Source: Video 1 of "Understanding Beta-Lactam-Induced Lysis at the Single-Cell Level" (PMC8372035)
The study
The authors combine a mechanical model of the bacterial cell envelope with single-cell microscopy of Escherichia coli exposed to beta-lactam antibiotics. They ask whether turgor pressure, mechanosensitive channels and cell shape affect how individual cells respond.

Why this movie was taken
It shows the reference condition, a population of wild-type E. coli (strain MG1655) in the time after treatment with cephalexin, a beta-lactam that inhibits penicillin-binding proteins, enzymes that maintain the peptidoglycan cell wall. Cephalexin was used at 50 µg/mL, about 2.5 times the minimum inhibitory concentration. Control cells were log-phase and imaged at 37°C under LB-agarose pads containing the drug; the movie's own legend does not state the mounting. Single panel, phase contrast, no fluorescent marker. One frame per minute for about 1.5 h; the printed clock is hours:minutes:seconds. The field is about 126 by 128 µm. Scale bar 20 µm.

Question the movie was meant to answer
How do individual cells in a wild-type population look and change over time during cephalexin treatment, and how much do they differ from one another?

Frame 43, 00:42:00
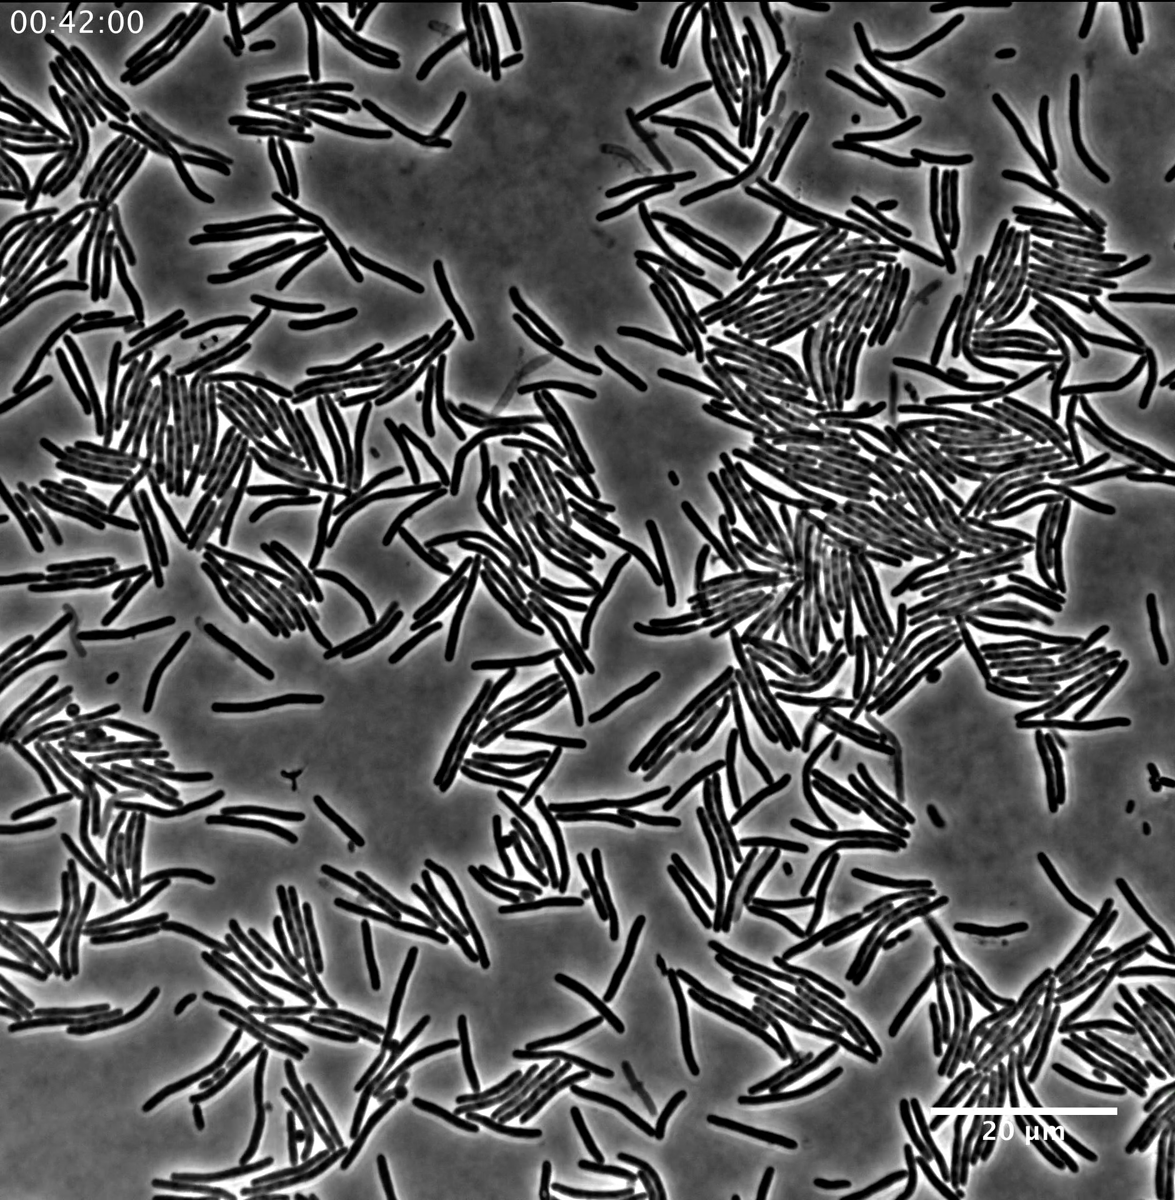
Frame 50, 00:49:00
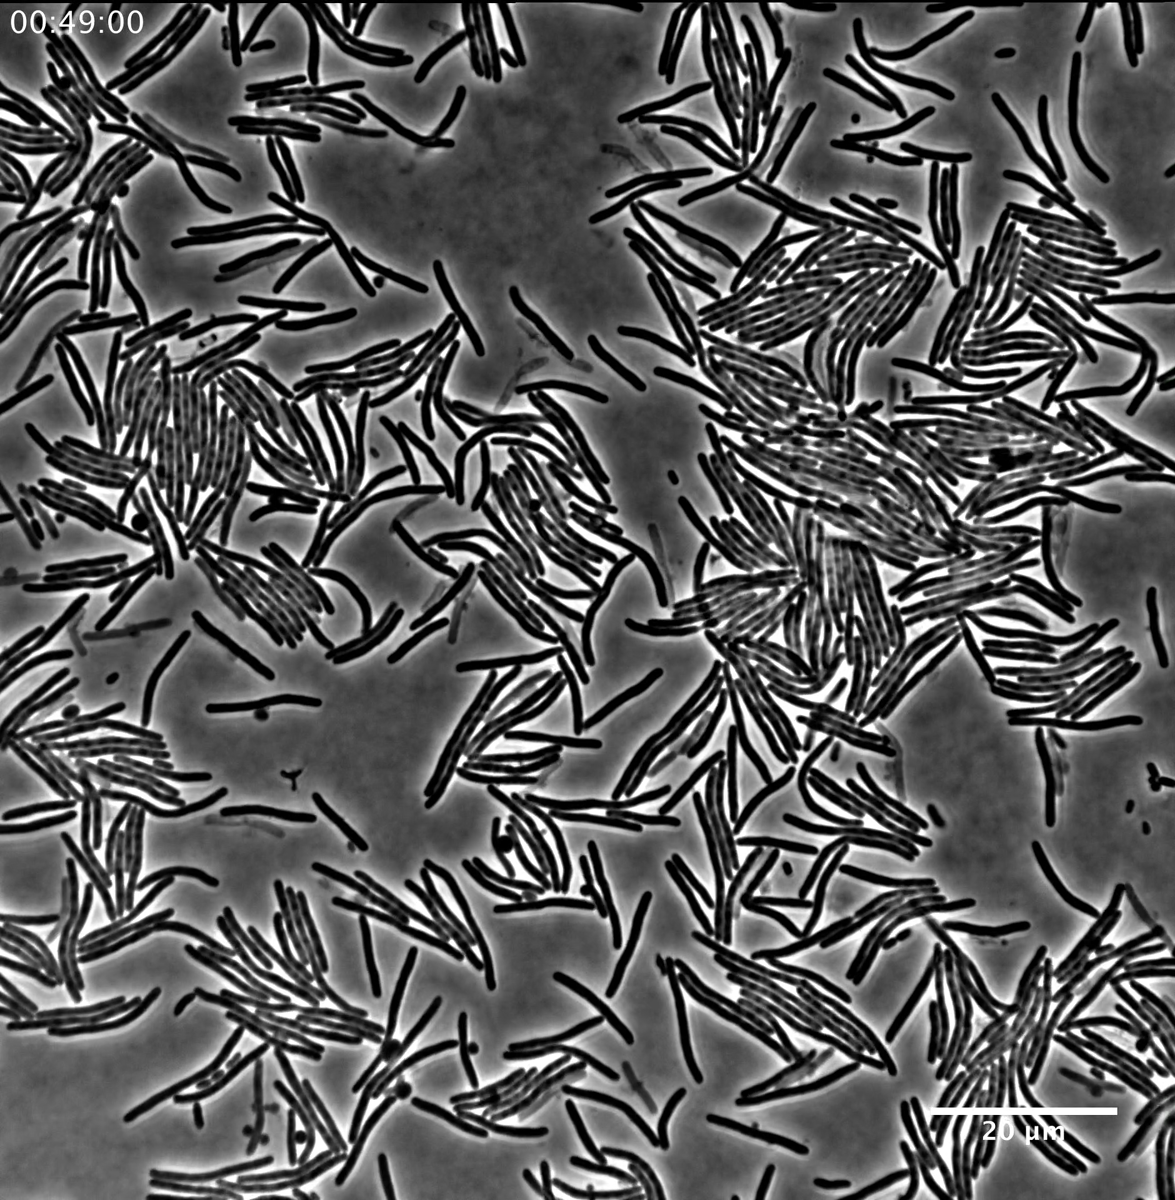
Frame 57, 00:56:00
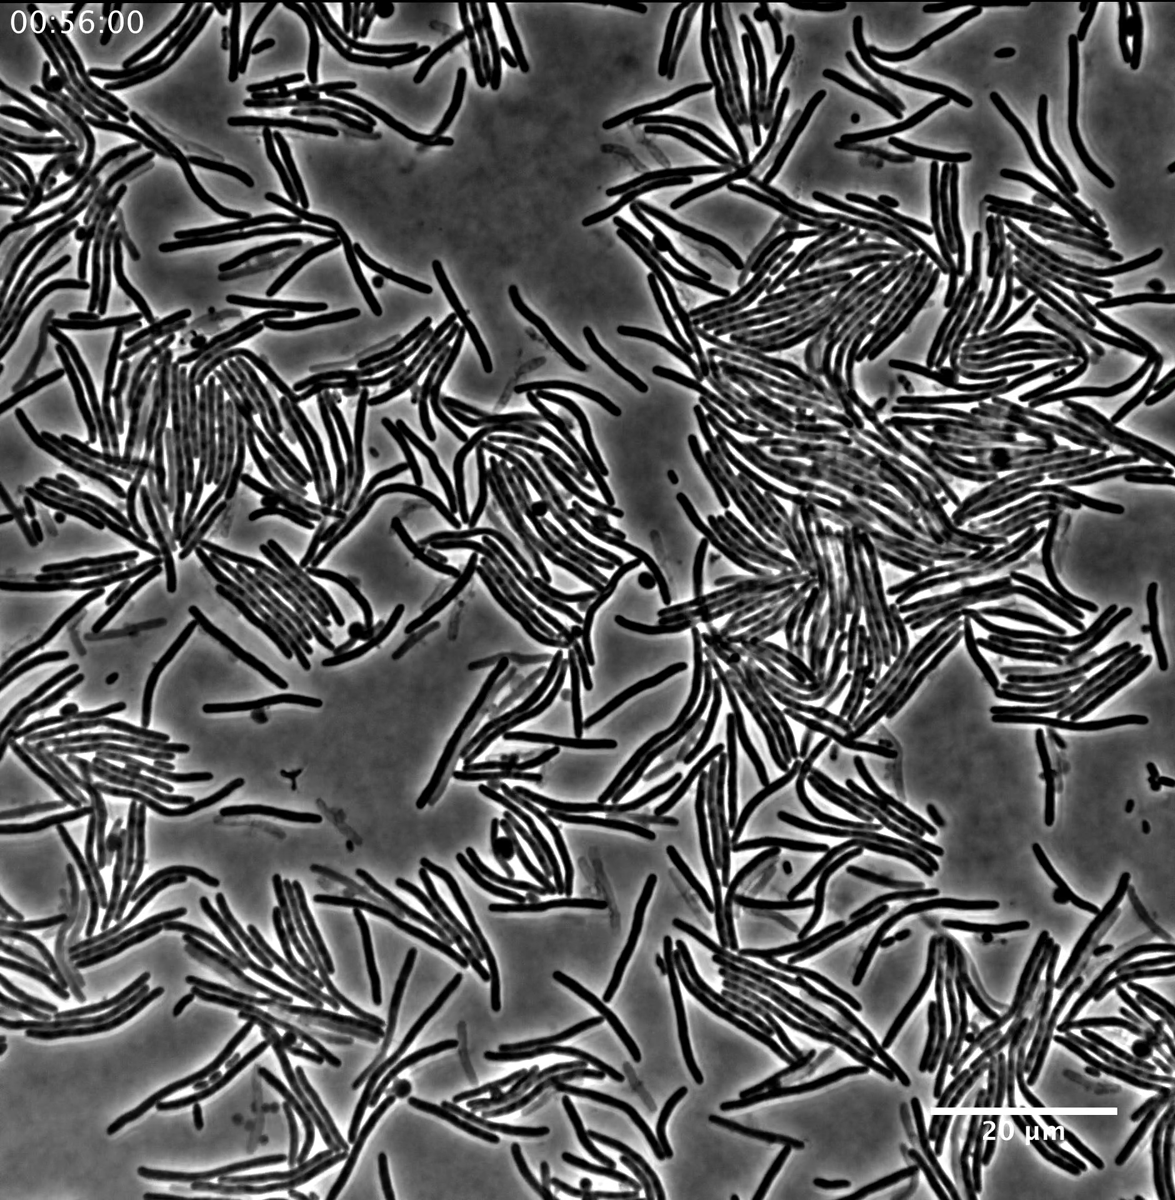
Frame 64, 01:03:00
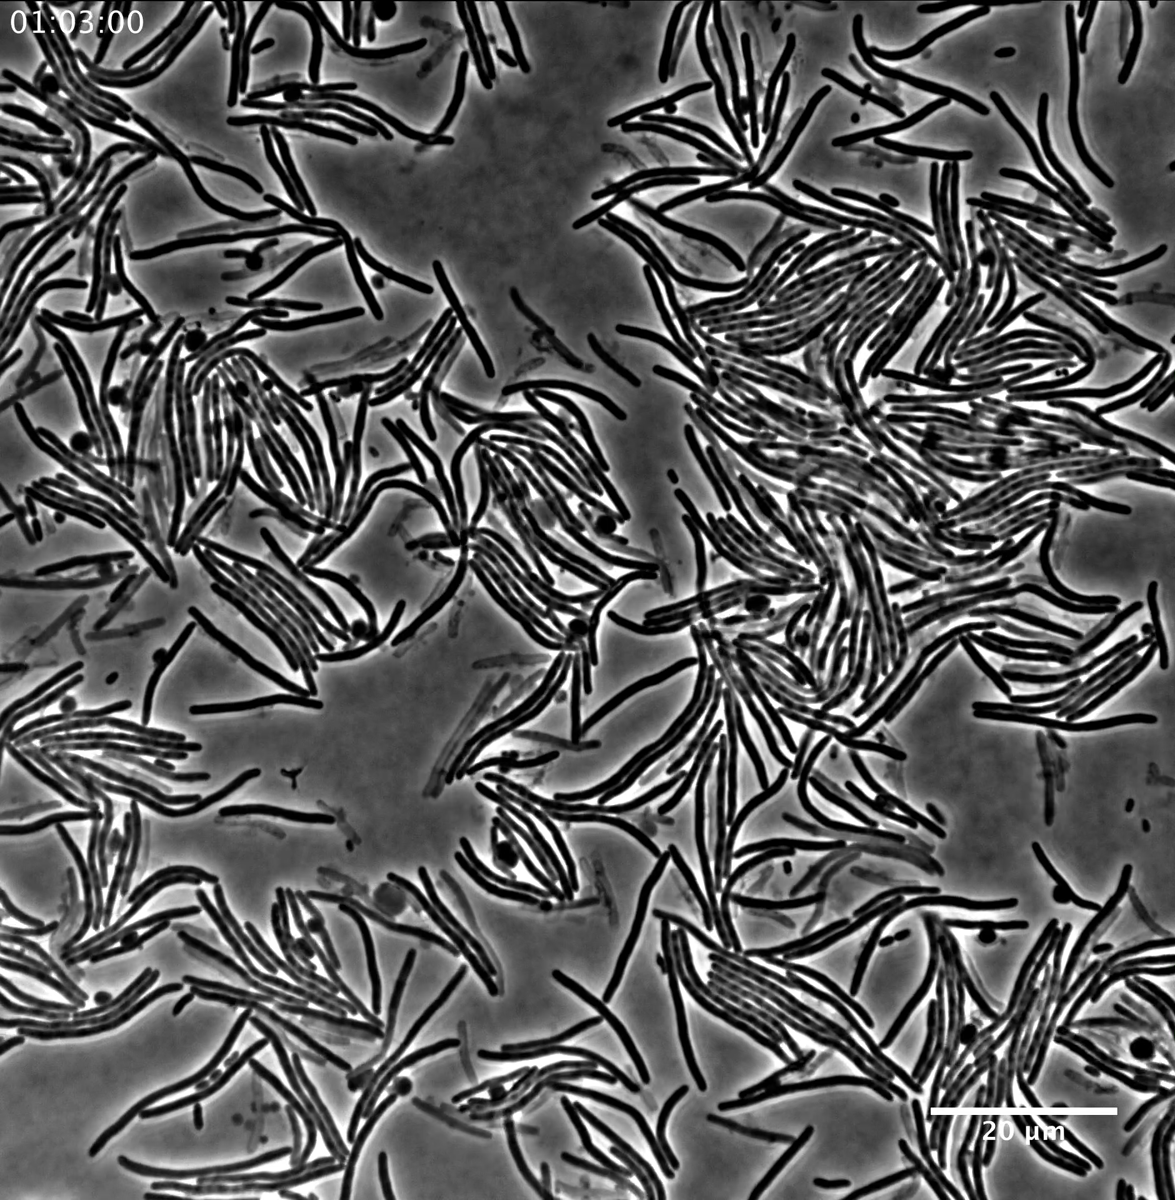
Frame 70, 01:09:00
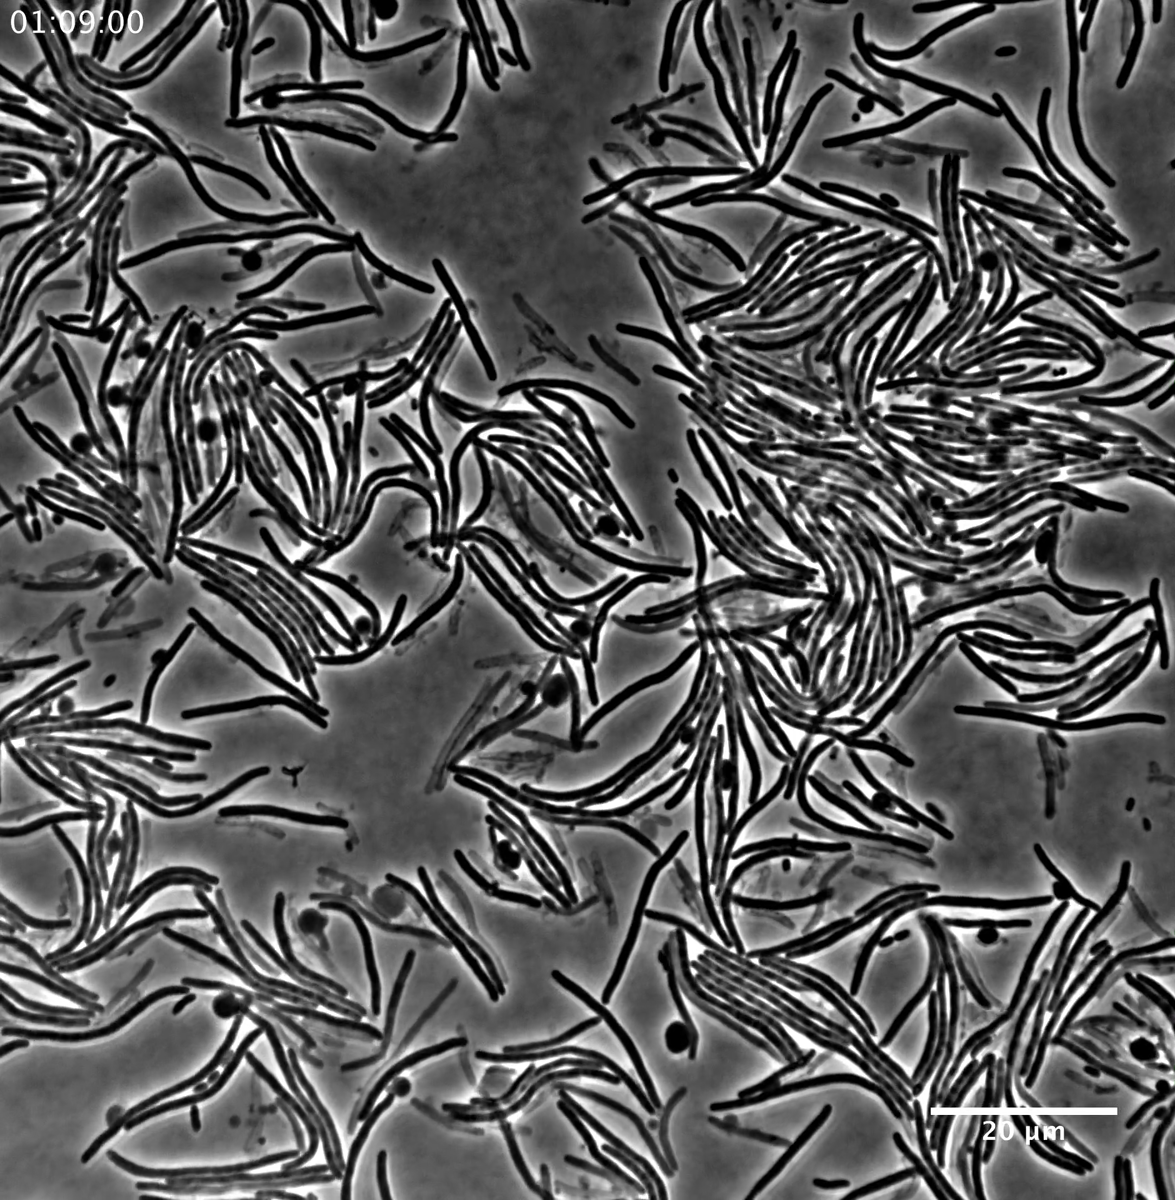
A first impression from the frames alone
Cells lose a whole bulge yet keep their cytoplasm, and one goes on elongating. Bulging under beta-lactams is usually treated as the step before lysis. Here two rods lose a dark bulge between frames, leave only a faint remnant, and stay uniformly dark. The isolated rod was followed for another 26 min and reached about 20 µm. The inner membrane must have been sealed at the neck before the bulge burst, or resealed within a minute, and the wall gap must have been bridged well enough to bear turgor again. Sealing at the neck by a partly built septum or by membrane pinching is inference. If this is general, bulging is reversible and the bulge acts as a sacrificial compartment.

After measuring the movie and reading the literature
One bacterium outlived its bulge and kept growing
Under a drug that weakens the cell wall, E. coli that bulge usually burst whole, but one isolated cell stopped growing while its bulge filled, resumed growth about five minutes before the bulge vanished, and elongated for 26 more minutes without lysing; four other cells that stayed dark after losing a bulge all emptied later, after 1 to about 18 minutes.

What could not be tested comes first: whether the neck between bulge and rod closed. That needs a membrane dye or cytoplasmic GFP and faster frames; this movie has one unmarked frame per minute with clipped blacks.

Cephalexin-treated E. coli become filaments, push out a bulge, and usually burst whole, as in the paper's single-cell movie and Figure 1D. The first reader saw two rods lose a bulge without lysing at that moment. Both events are real.

The better case, an isolated rod (cell A), grew at about 0.27 µm per minute until a bulge filled at frames 46-48. It then shortened slightly, thinned by about a tenth, and grew only about 0.06 µm per minute for ten minutes. Rough volumes suggest the rod gave up about what the bulge took. Elongation resumed at about frames 58-60 with the bulge still attached and no longer enlarging; the automatically found left tip shows the same. At frame 64 the bulge was gone, leaving a smudge. The rod stayed dark and reached 19.6 µm at frame 90. This order favours separation of the bulge before it burst, and there was no length jump to suggest retraction.

Several measurements do not fit neatly. The rod gained 0.44 µm at frames 52-54 while the bulge was still enlarging, its width had not recovered before bulge loss, and growth with a bulge attached is not proof of a closed neck. Cell B, at the colony edge, re-inflated in the same minute as its bulge vanished, so it does not show the order. It stayed dark for roughly 18 minutes and was a ghost by frame 70.

Survival was not the rule. Of five rods found that stayed dark for at least one frame after bulge loss, only A kept elongating. B, cell C, the rod at (649,579) and a channel-deficient rod in Video 5 all emptied later. Lasting regrowth was seen in none of the five other movies. The detector found both known cases but too many false ones to give a rate. 'Bulging is reversible' as a general statement is not supported.

The source paper partly anticipates this: under flow, bulges can detach and persist. I found no mention of resumed growth, but Figures 2-4 and supplementary Figures S1 and S6-S8 were not opened. Searches gave no precedent, and Yao 2012 and Wong & Amir 2019 were not read. What remains as new is the timing in one cell.

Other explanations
1. Resealing within a minute of the burst: about 20% for A (growth already resumed, but this does not exclude an open neck); about 35% for B.
2. Bulge drawn back into the rod: under 5% for A (rod 13.0 to 13.21 µm across the loss, no jump, remnant left); about 20% for B (rod gained ~1 µm3 in that minute, less than the roughly 2-3 µm3 bulge; ring left).
3. Bulge pinched off whole and left rather than bursting: about 10%. No free dark sphere was seen nearby and a smudge stayed at the site. It also requires a closed neck, so it overlaps with the main reading.
4. Bulge of a neighbouring or underlying cell: under 3% for A (isolated), about 5% for B.
5. Outer-membrane-only bleb: about 7%. The bulge was as dark as cytoplasm, and its volume matched rod loss.
6. Tracking error or splice: about 1% for A, low for B until about f58.
The first reader's general claims (bulging is reversible; the bulge is a sacrificial compartment) are not supported: 4 of 5 rods that stayed dark after bulge loss emptied later, and the other lysing cells inspected closely emptied together with the bulge.

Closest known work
Nearest opened: PMC8372035 (the source). Same: strain, drug, and a bulge separating from a cell (Fig. S5B, under flow). Left as new: in one cell with no stated flow or sorbitol, growth stops, resumes before the bulge is lost, and continues for 26 min after.
PMC12081710 (opened at search terms): saccharin, E. coli filaments, bulges, then lysis to ghosts; no survival after bulge loss in the passages read.
PMC6650389, PMC7082316, PMC10333910 (openings only, not opened): filamentation, morphology and lysis under beta-lactams; bulge fate not mentioned there.
PMC13712847 (opening only): Shewanella spheroplasts revert to rods after the drug is removed; differs in whole-cell form and drug removal.
Yao et al. 2012 and Wong & Amir 2019, cited by the source, were not opened and are the likeliest places for an earlier report.

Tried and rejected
- First automatic length of cell A merged touching neighbours from f60; replaced by a tip-to-tip path.
- Opening-based blob tracker: too many false positives from packed rods, and it caught bulge A in one frame only. The abrupt-loss detector recovers both known cases (f49, f63) but gives 84 main-movie candidates, many of them packed rods or gaps; 24 were enlarged. No survival rate is claimed, and survivors inside packed regions may have been missed.
- (141,523): bulged cell lysed, neighbour survived. (748,242): ordinary lysis. (81,443): rod already grey.
- (649,579): bulge gone one frame before the rod became a ghost.
- Cell C (145,670): bulge f60-71, gone f72, rod dark one frame, grey f73-74, never recovered.
- Cell B width upper quartiles were contaminated by a neighbour; medians only.

